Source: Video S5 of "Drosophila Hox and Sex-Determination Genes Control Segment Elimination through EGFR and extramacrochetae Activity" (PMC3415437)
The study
Adult Drosophila males have no seventh abdominal segment (A7), while females have one. The authors film the abdomen of living pupae, with various markers and mutants, to learn what happens to the cells of this segment. The adult abdominal epidermis is made by histoblasts, small diploid cells that grow in nests among large polytenic larval epidermal cells (LECs).

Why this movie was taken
It is one of the descriptive movies of male pupae without an experimental perturbation. The pupa carries neuroglian-GFP (nrg-GFP, green), which labels cell membranes, so both cell types are outlined: LECs are the big cells, histoblasts the small ones. Single panel, posterior at the top; the genitalia are at the top of the field. The field includes segments A6 and A7, and bristle precursors of A6 can serve as landmarks. Confocal maximum projections, one every 10 min according to the methods, from about 35 to 50 h after puparium formation (25°C staging); 97 frames. No scale or clock is given.

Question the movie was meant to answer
How do the histoblasts and larval cells of the posterior male abdomen behave, and change position, over this period?

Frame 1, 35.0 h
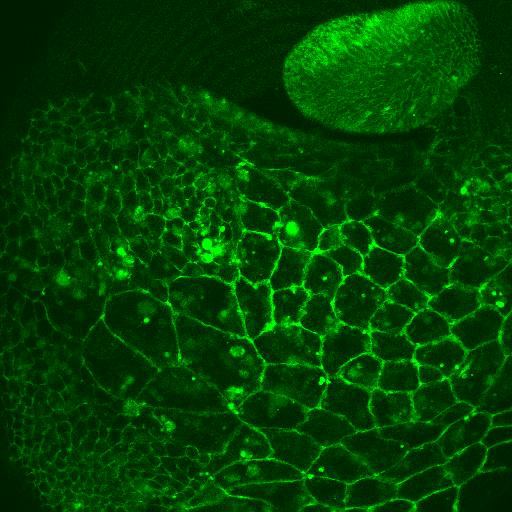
The posterior abdomen of this male pupa is midway through replacing its larval skin. Two epithelial populations share one continuous sheet: polytenic LECs, which stopped dividing in the embryo, and diploid histoblasts, which proliferate and spread from their nests. In other abdominal segments, LECs at the histoblast front constrict apically, drop out of the sheet, die and are engulfed by haemocytes, so the epidermis changes owner without opening a gap. Histoblasts normally remain to build the adult segment, but the adult male has no A7. The movie can therefore show whether A7 histoblasts form a territory at all, and whether they then die, move or merge with A6.

At 35 h, replacement is well under way but unfinished. Nrg-GFP outlines two fields of small cells on one flank, probably the A7 nest beside the genitalia and the A6 nest anterior to it, still separated by a bridge of very large LECs. Male A7 has thus apparently produced many histoblasts. LECs still hold the central epidermis, and small cells at the opposite flank probably belong to the contralateral nest. Bright rounded bodies cluster near the posterior nest's front, probably LEC remnants or haemocytes carrying them; one frame cannot exclude dying histoblasts. No bristle precursors are recognisable yet.

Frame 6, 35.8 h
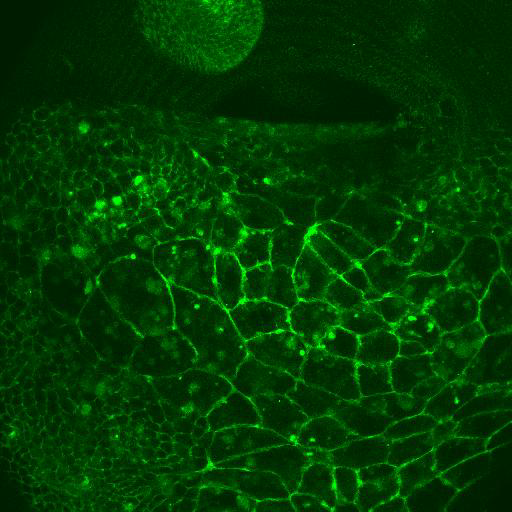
Two programmes are running side by side: the male terminalia are turning, and LECs are starting to leave the epidermis. One genital lobe recedes from view while its apparent partner comes in on the opposite side, both briefly visible together. This fits the roughly 360° rotation of the male genitalia known from other work, though tilting cannot be excluded.

Within the LEC field, well away from the histoblast front, small LECs shrink and their borders converge on a bright membrane node within about 10 min. Their neighbours then stretch toward it as a rosette, probably pulled by apical actomyosin constriction as the cells drop out. Bright rounded bodies beside the node come and go, consistent with haemocytes clearing the remains. LEC loss here is therefore not confined to contact with histoblasts.

The LEC bridge between A6 and A7 persists. The anterior LECs shift slightly posteriorly, but tissue flow and whole-pupa movement cannot yet be separated.

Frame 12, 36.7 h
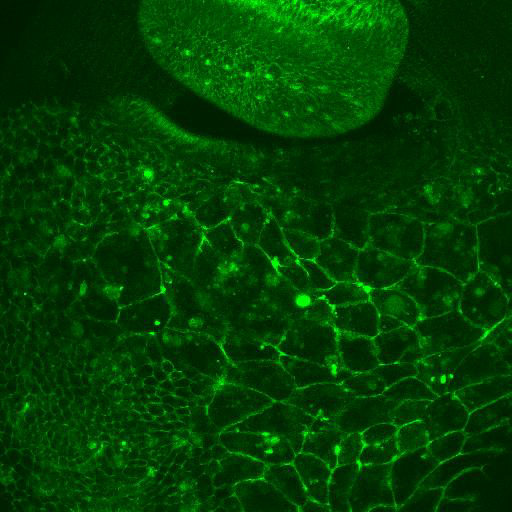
The LEC field is being dismantled cell by cell while its surviving cells shift posteriorly. One small central LEC shrinks from about 36.1 h to a remnant by 36.6 h, leaving only a ragged node at 36.7 h. A large bright body appears beside it at 36.4 h, before the collapse is complete, so it is probably a haemocyte or an earlier corpse rather than this cell's remains. Nearer the A7 nest, LEC borders fade or break up, consistent with apical loss, although cells leaving the focal range could look similar.

The LEC bridge between A6 and A7 shortens at its lateral end and narrows slightly as the A6 histoblast front advances posteriorly; the nests have not clearly merged.

A genital lobe, now showing rows of probable bristle precursors, sweeps steadily toward the opposite flank and anteriorly while the LECs move the other way. Whole-pupa drift cannot explain these opposing motions, which strengthens the case for terminalia rotation and real tissue flow.

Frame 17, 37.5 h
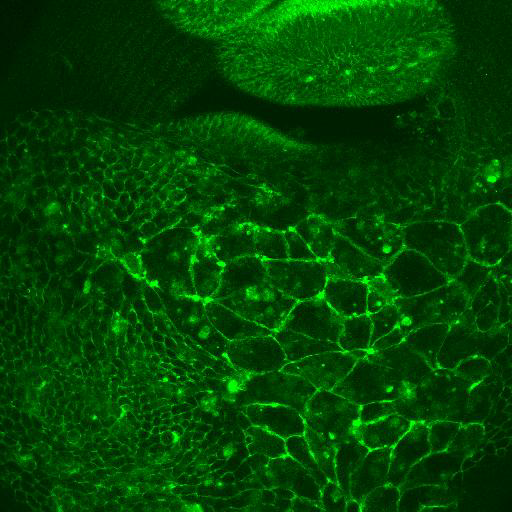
The A6 and A7 histoblast nests are closing on each other as the LECs between them are squeezed out. The LECs that spanned the lateral bridge at 36.7 h narrow and shorten. One border thickens into a knotted band at about 37.2 h, and by 37.5 h only small, angular LEC profiles remain there. A6 histoblasts now fill ground just vacated. Histoblast advance and apical constriction of the LECs probably both contribute; outlines alone cannot say which leads. Male A7 histoblasts are therefore still present and apparently about to join A6, with no sign yet of their wholesale loss.

More medially, larger LECs persist around bright nodes. A large bright body lingers at the A6 front from 37.0 h and becomes smaller by 37.5 h, probably a debris-laden haemocyte or a corpse.

The genital lobe continues across, now swinging back posteriorly as another lobe follows. This arc further supports rotation. The fold bordering A7 shifts the same way, suggesting that tissue around the genitalia moves too.

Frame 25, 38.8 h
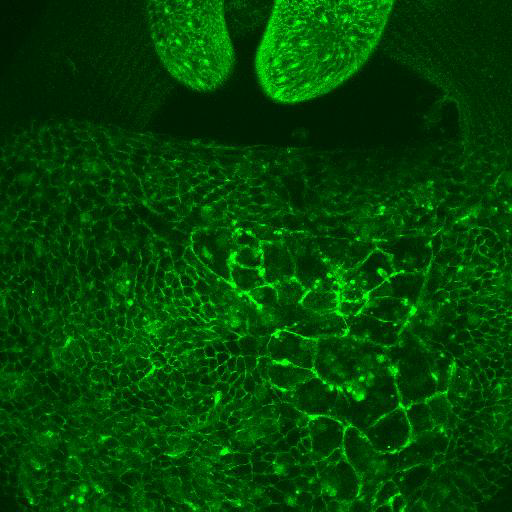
The A6 and A7 histoblast nests have joined on this flank, turning the LEC field from a bridge between nests into a shrinking central island. The last lateral LEC profiles disappear by about 38.1 h, leaving no gap. Histoblasts then push medially and, in A6, even further posteriorly: bright streaks there, probably the first bristle organs, travel four to five cell widths toward A7 between 37.5 and 38.8 h. Cells at the front show stretched or enlarged outlines, so spreading probably helps cover vacated ground alongside proliferation. Contralateral histoblasts also advance, and small cells now line the genital border behind the LECs, although sinking of the fold there may have exposed some of them. A7 histoblasts still show no wholesale loss.

LEC removal speeds up and becomes collective. Posterior LECs shrink into a cluster of small rings, while central LECs draw toward a node by 38.1 h and are broken outlines by 38.8 h. In other abdominal segments LECs likewise switch from dying singly to dying in clusters (PMC11472926). Beaded bodies accumulate here and more anteriorly, probably LEC fragments or haemocytes engulfing them.

A second bristle-bearing genital lobe crosses in the same direction as the first, with a third behind it: continuing rotation explains this better than tilting.

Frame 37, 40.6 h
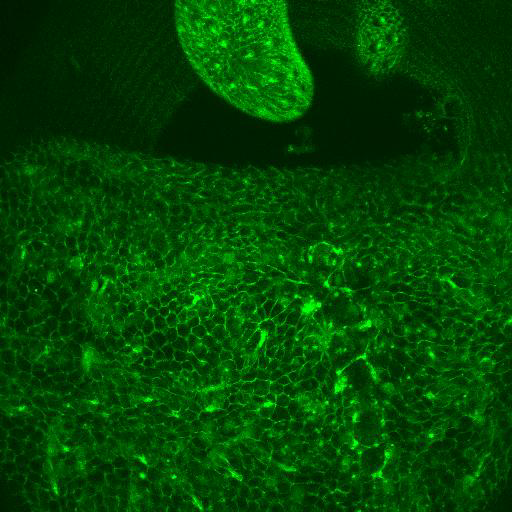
Histoblasts from the two flanks are closing over the midline as the last LECs leave, and the territory behind A6 is shortening fast. Three bright streaks, probably A6 bristle organs, travel posteriorly by about six cell widths as well as medially, while the A7 margin beside the gap moves anteriorly by about two. The strip between them loses roughly two-fifths of its length in under two hours, most steeply before 40.0 h. A7, together with the bristle-free rear of A6, is thus squeezed from both sides, and more from the A6 side. No obvious wave of histoblast loss is visible, though cells turning inward in this dense strip would be hard to see. Some of the margin's shift could be unfolding.

The broad LEC island collapses mainly from side to side, fastest between about 39.1 and 40.0 h. Its posterior LECs shrink into bright-bordered clusters, and by 40.6 h only a broken line of small LEC profiles and debris remains. The sheet stays continuous. LEC constriction pulling and histoblast spreading probably both drive the medial flow, and removal of LECs probably frees space for A6 to advance.

The third genital lobe follows the second across while debris in the gap stays put, excluding field drift. Both lobes slow after about 39.7 h, so rotation may be ending, though arc geometry could contribute.

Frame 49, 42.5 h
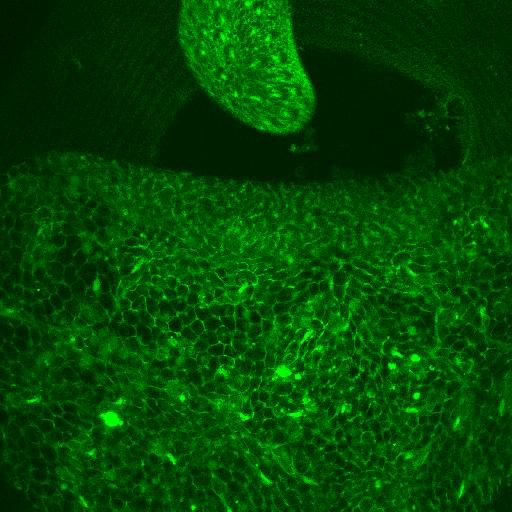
The LECs finish leaving, and histoblasts now cover the midline as one continuous epithelium. The last broken chain of LEC profiles shrinks from 40.6 to 41.2 h. At its posterior end the histoblasts form a rosette at about 41.6 h, probably drawn in by the final extrusions, and this relaxes into ordinary packing by 42.5 h. A large rounded body appears on one flank by 41.2 h and wanders through the field against the local tissue flow, which suits a debris-laden haemocyte better than a dying histoblast.

The A6 bristle organs on both flanks converge medially. They still shift slightly posteriorly while the A7 margin moves anteriorly past stationary debris in the gap, so the strip between them loses about another fifth, now mostly by retreat of the margin. This favours true retreat over simple unfolding, although inward folding could contribute. In Drosophila the bristles lie in the anterior compartment and the whole posterior compartment lacks them (PMC2409322), so this strip must hold both the A7 remnant and the rear of A6; without a marker their border cannot be drawn. Cells in it look denser, without obvious mass death.

The main genital lobe no longer moves sideways, so rotation has probably ended; the other fades from view.

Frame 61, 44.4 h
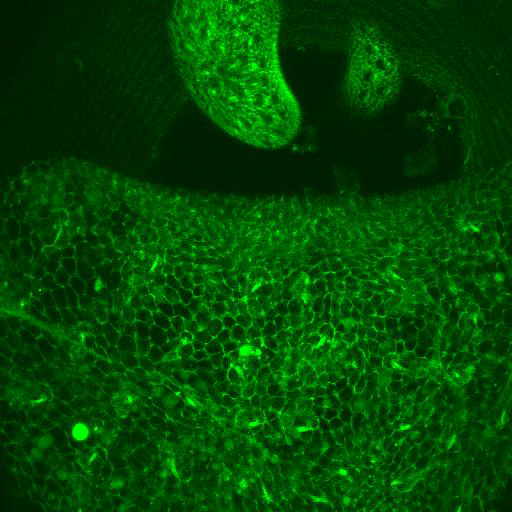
With the epidermal gap closed, this flank's midline histoblasts settle into ordinary polygonal packing while the territory behind the A6 bristle organs, the A7 remnant plus the rear of A6, continues to shorten. The posterior margin retreats anteriorly past stationary debris, whereas the nearest A6 bristle organs stay at almost the same anterior-posterior level and move only slightly further medially. The strip between them therefore narrows by about a sixth. More anterior A6 tissue shifts slightly anteriorly, so A6 may be lengthening as the strip contracts. Cells near the margin remain small and crowded without a wave of extrusion. Cell contraction, rearrangement, single-cell loss and inward folding could all contribute, but a projection cannot separate them.

Cleanup is finishing: small bodies on the opposite flank largely disappear after 43.4 h, probably cleared by haemocytes. Two large bodies still wander independently of the epithelium, one rounding up, which fits debris-laden haemocytes.

The genital lobe that had faded reappears from 43.1 h and lengthens anteriorly without sweeping sideways. The main lobe also advances anteriorly with little lateral travel, so extension or settling now outweighs rotation.

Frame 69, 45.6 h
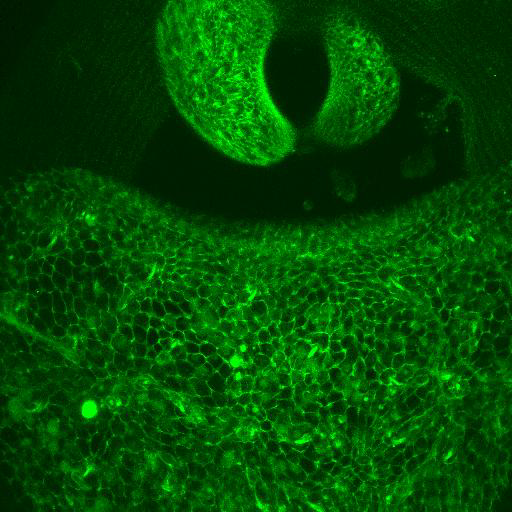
The strip behind the A6 bristle organs keeps shortening, and its retreat is now strongest at the midline. The medial margin withdraws steadily anteriorly, about three times as far as the margin on this flank, so the edge bows inward. A small body that lay at the margin is left behind in the gap. The nearest A6 bristle organs now move anteriorly too, but only about a third as far, so the strip narrows by roughly another fifth. A6 is therefore probably being carried or pulled along, while the strip, the A7 remnant plus the rear of A6, continues to contract.

Many histoblasts behind the margin lie flattened in arcs parallel to it, as expected if the tissue is compressed along the anterior-posterior axis. Their spacing along that axis barely changes, however, so flattening alone cannot account for the loss of length: cells must also rearrange or leave the visible surface. Inward folding at the dense edge could hide this, and no wave of extrusion is visible.

The second genital lobe extends anteriorly and the two lobes now face each other nearly symmetrically, consistent with rotation being complete. One large rounded body moves posteriorly against the epithelial flow, supporting a free haemocyte.

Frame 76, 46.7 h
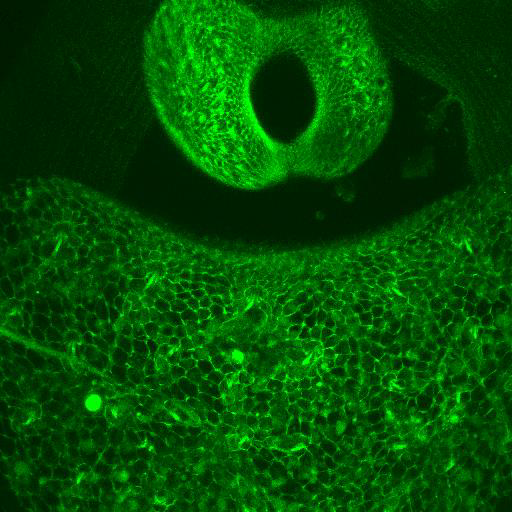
The strip behind the A6 bristle organs continues to shorten, mainly at the midline. Its medial margin retreats steadily anteriorly, about three times as far as the nearest A6 bristle organs, so the strip between them loses another fifth to a quarter. Tissue well inside A6 now shifts anteriorly by a similar distance to those organs, so A6's bristle-bearing part is probably displaced as a unit while shortening concentrates behind it, in the A7 remnant or the bristle-free rear of A6. Small debris in the gap drifts too, but the larger debris and gap border stay nearly fixed, so field drift does not explain the retreat. Histoblasts behind the edge remain crowded, with no wave of extrusion; contraction, hidden cell loss and inward folding at the dense rim remain candidates.

The terminalia advance anteriorly with little sideways sweep. A faint bridge between the lobes becomes a clear epithelial band, closing the outline of an oval opening. These may be the anal plates around the anus; the bridge probably rises into view rather than newly fusing.

Two large rounded bodies persist, one wandering back and forth, while small bodies beside the other fade, consistent with haemocyte clearance.

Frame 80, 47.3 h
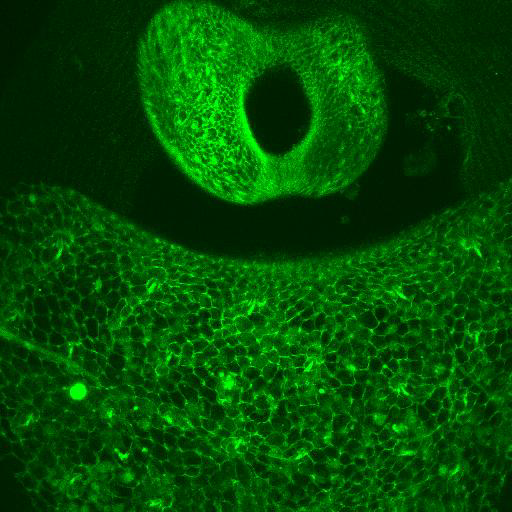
The strip behind the A6 bristle organs keeps shortening at its midline, and the terminalia now follow it anteriorly at almost the same rate. The medial margin retreats steadily, still two to three times as far as the nearest A6 bristle organs, so the strip between them loses roughly another eighth. Tissue deeper in A6 shifts about as much as the nearest organs, which again puts most of the shortening behind them, where the A7 remnant and the bristle-free rear of A6 lie. Histoblasts behind the dense rim stay flattened along it, with no visible wave of extrusion.

The gap stays nearly constant in width while its larger debris barely moves. The terminalia and the abdominal margin may therefore be mechanically linked, perhaps through the connecting epithelium, though independent movements could match by chance. The epithelial band in front of the presumed anus broadens and its notch becomes shallower, probably as more tissue rises into view.

One rounded body still wanders back and forth; the other loses its compact outline, consistent with a haemocyte spreading, breaking up its cargo or moving deeper.

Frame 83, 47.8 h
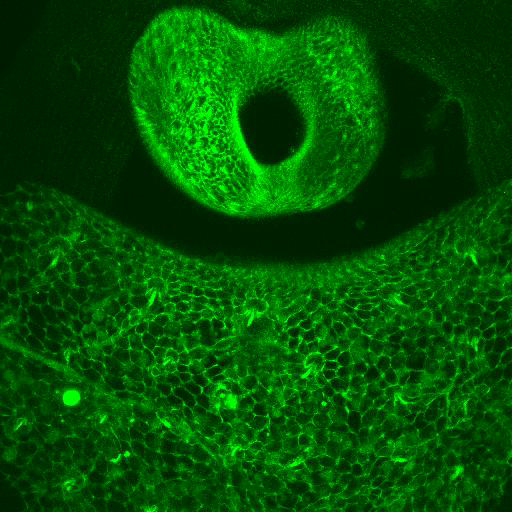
Shortening behind the A6 bristle organs has slowed or paused at the midline, while the terminalia keep advancing. The medial margin now moves anteriorly only slightly, no further than the nearest A6 bristle organs, so the strip between them no longer measurably narrows. Half an hour is too short to call this an end to contraction. Histoblasts behind the dense rim stay flattened along it, still without a wave of extrusion.

The terminalia advance a few times as far as the margin, narrowing the gap visibly. This weakens the tight mechanical linkage suggested at 47.3 h; the two movements are at least partly independent.

Around the presumed anus, the opening shortens mainly because its posterior border moves anteriorly faster than its anterior border. The anterior epithelial band deepens and its notch smooths into a rounded edge. The anal plates are probably still tilting or rising into view, though true narrowing could contribute.

The two bright bodies persist, one beaded and irregular, consistent with haemocytes still processing debris.

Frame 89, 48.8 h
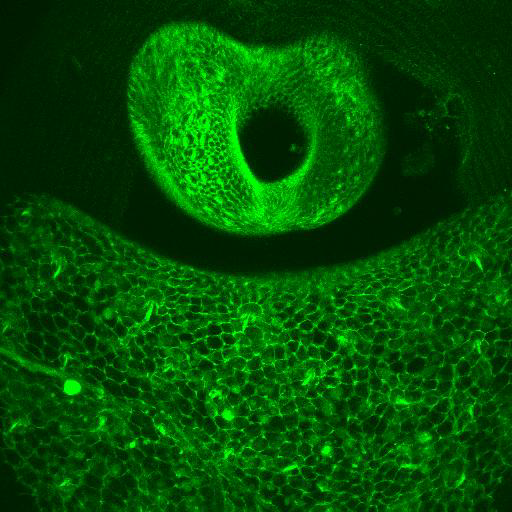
The strip behind the A6 bristle organs has resumed shortening at the midline after the near-pause at 47.8 h, but slowly. The medial margin creeps anteriorly over the hour while the nearest midline A6 bristle organ moves only about half as far or less, so the strip between them loses roughly a tenth to a fifth. A more lateral organ keeps pace with the margin, so part of the movement is displacement shared by A6 and whatever remains of A7. Flattened histoblasts still line the rim with no wave of extrusion, leaving contraction, hidden cell loss and infolding as candidates.

The terminalia again advance faster than the margin, narrowing the gap by about an eighth while the larger debris there stays put. Both borders of the presumed anus now move equally and its size holds, so simple translation has largely replaced the tilting or narrowing inferred earlier.

Several A6 bristle organs show clearer shafts with arc-shaped borders at their bases, probably bristle growth and socket formation, though sharper focus may contribute.

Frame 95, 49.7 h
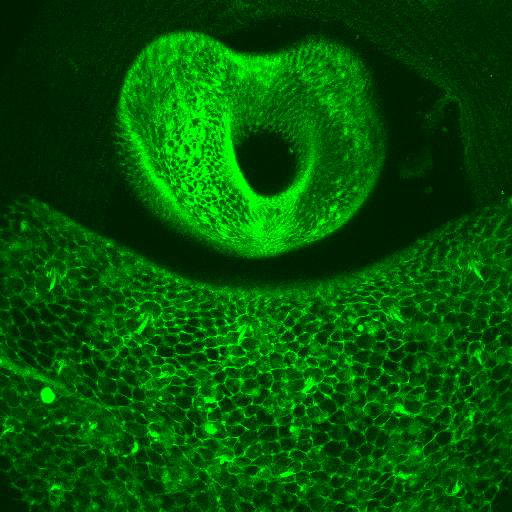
At the midline, the strip behind the A6 bristle organs has stopped shortening measurably: margin and organs now move anteriorly together. Only four or five rows of small, partly flattened histoblasts lie between them. Tissue deeper in A6 moves roughly half to two-thirds as far, so compression may now extend into posterior A6, unlike earlier, when A6 shifted largely as a unit. Bristles normally stop short of the posterior compartment (PMC2409322), so these last rows may all belong to A6 and A7 may already be gone from the midline surface. No wave of extrusion appears; loss of tissue at the out-of-focus rim remains possible.

The terminalia still outpace the margin, closing about another fifth of the gap. The posterior border of the presumed anus advances further than the anterior one, and the anterior band deepens, so tilting or rising has probably resumed. Much of the advance comes as a step after 49.5 h, when A6 steps anteriorly too and a dark space opens behind the terminalia. Similar paired steps recur every 20–30 min through this hour, suggesting pulses of body posture or pressure rather than steady growth.

Clearer arcs around the nearest bristle shafts support socket formation. A rounded body jumps laterally past its neighbours, consistent with a free haemocyte.

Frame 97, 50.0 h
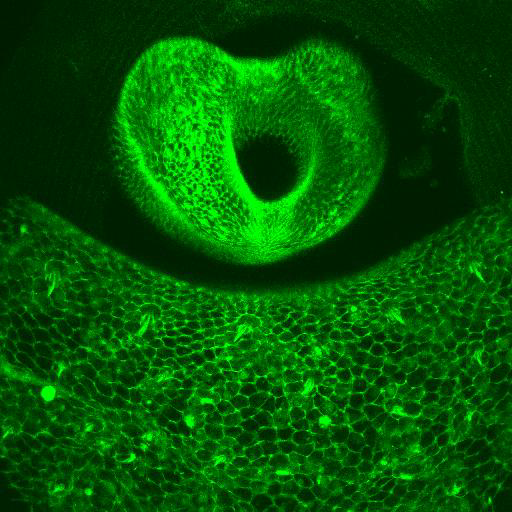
The movie ends with a narrow crowded strip behind the A6 bristle organs that is no longer measurably shortening. The midline margin and nearest organs shift only slightly, so the near-halt seen at 49.7 h continues, though 20 min cannot show it is final. Four or five rows of flattened histoblasts remain. At 44.4 h the strip was twice as long, yet cell spacing along its axis has fallen only by about a tenth to a fifth, so several rows must have left the visible surface or been rearranged sideways; flattening alone does not explain the loss. Infolding and extrusion at the hidden rim remain the main candidates. Because the posterior compartment of A6 lacks bristles, the surviving rows may be entirely A6, so whether any A7 persists at the midline cannot be read here.

The terminalia stay nearly still until 49.8 h, then step anteriorly as a unit by 50.0 h, with both borders of the presumed anus moving about equally. A6 steps with them by nearly the same amount, which again points to a shared posture or pressure pulse rather than growth of the terminalia.

The midline bristle organ's basal arc sharpens, supporting socket formation. Two rounded bodies slide apart laterally within A6, consistent with free haemocytes.

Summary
The male posterior abdomen exchanges its larval epidermis for histoblasts while the territory behind the A6 bristles collapses. At 35.0 h, polytenic LECs still hold the centre and separate the presumed A6 and A7 nests. LECs constrict and leave, at first singly, some far from the histoblast front, and later in clusters. Histoblasts spread behind them, join A6 to A7 laterally by about 38.1 h and close the midline between 40.6 and 42.5 h without an open gap. Wandering rounded bodies, probably haemocytes, accompany the cleanup.

A6 flows posteriorly until about 40–41 h, and the posterior margin retreats anteriorly from about 38.8 h. The strip between the nearest A6 bristle organs and the margin, which holds A7 and the bristle-free rear of A6, loses about two-fifths of its length between 38.8 and 40.6 h alone, and about three-fifths by 44.4 h. It then halves again by 48.8 h, now by retreat of the margin, strongest at the midline, and is nearly stable after that. The terminalia sweep sideways, probably rotating, until about 40.6 h, slightly later than the 36–38 h end reported elsewhere (PMC4682055), and then advance anteriorly as the presumed anal plates come into view.

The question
The movie answers much of it. LECs are removed and replaced by histoblasts (35.0, 38.8 and 42.5 h), and A7 histoblasts first form a real territory continuous with A6. A6 histoblasts then move posteriorly and the margin moves anteriorly, so the territory between them shrinks to roughly a fifth (compare 38.8, 44.4 and 50.0 h). After 44.4 h the strip halves while cell spacing falls only by about a tenth to a fifth, so rows of cells leave the visible surface or rearrange sideways. Individual extrusions are not resolved, and the rim is out of focus, so the route is not shown here. Companion movies of the study, described as showing A7 histoblast delamination and A6 posterior cells reaching the genitalia, make loss from the surface the likelier reading. In one of them the engrailed-labelled A6 band nearly meets the terminalia by about 47–48 h. With no segment marker in this movie, the last four or five rows may be entirely posterior A6.

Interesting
1. LECs collapse into isolated nodes well away from histoblasts at 35–36 h, but in clusters at 38–40 h. In other segments such a switch follows falling EGFR/ERK signalling in LECs (PMC11472926). The pattern is clear, its cause here unknown. Imaging an ERK reporter and a caspase sensor in A7 LECs would test whether the same switch operates.

2. The strip is first shortened mainly by A6 moving posteriorly, later by the margin moving anteriorly, about twice as far at the midline as on the flank. LEC removal could free the early movement, and local loss or infolding at the rim could drive the late one. The two-phase pattern is fairly secure, the force sources speculative. Laser cuts at the rim and in A6, optical cross-sections and clones marking A7 could separate these.

3. Rotation ends while the strip is still shortening, and between about 47 and 50 h the terminalia and A6 step anteriorly together every 20–30 min. Posture or pressure pulses probably move both, so this coupling need not mean that the terminalia pull on A7. Blocking rotation genetically while tracking the A7 margin, and filming faster during muscle silencing, would test it.

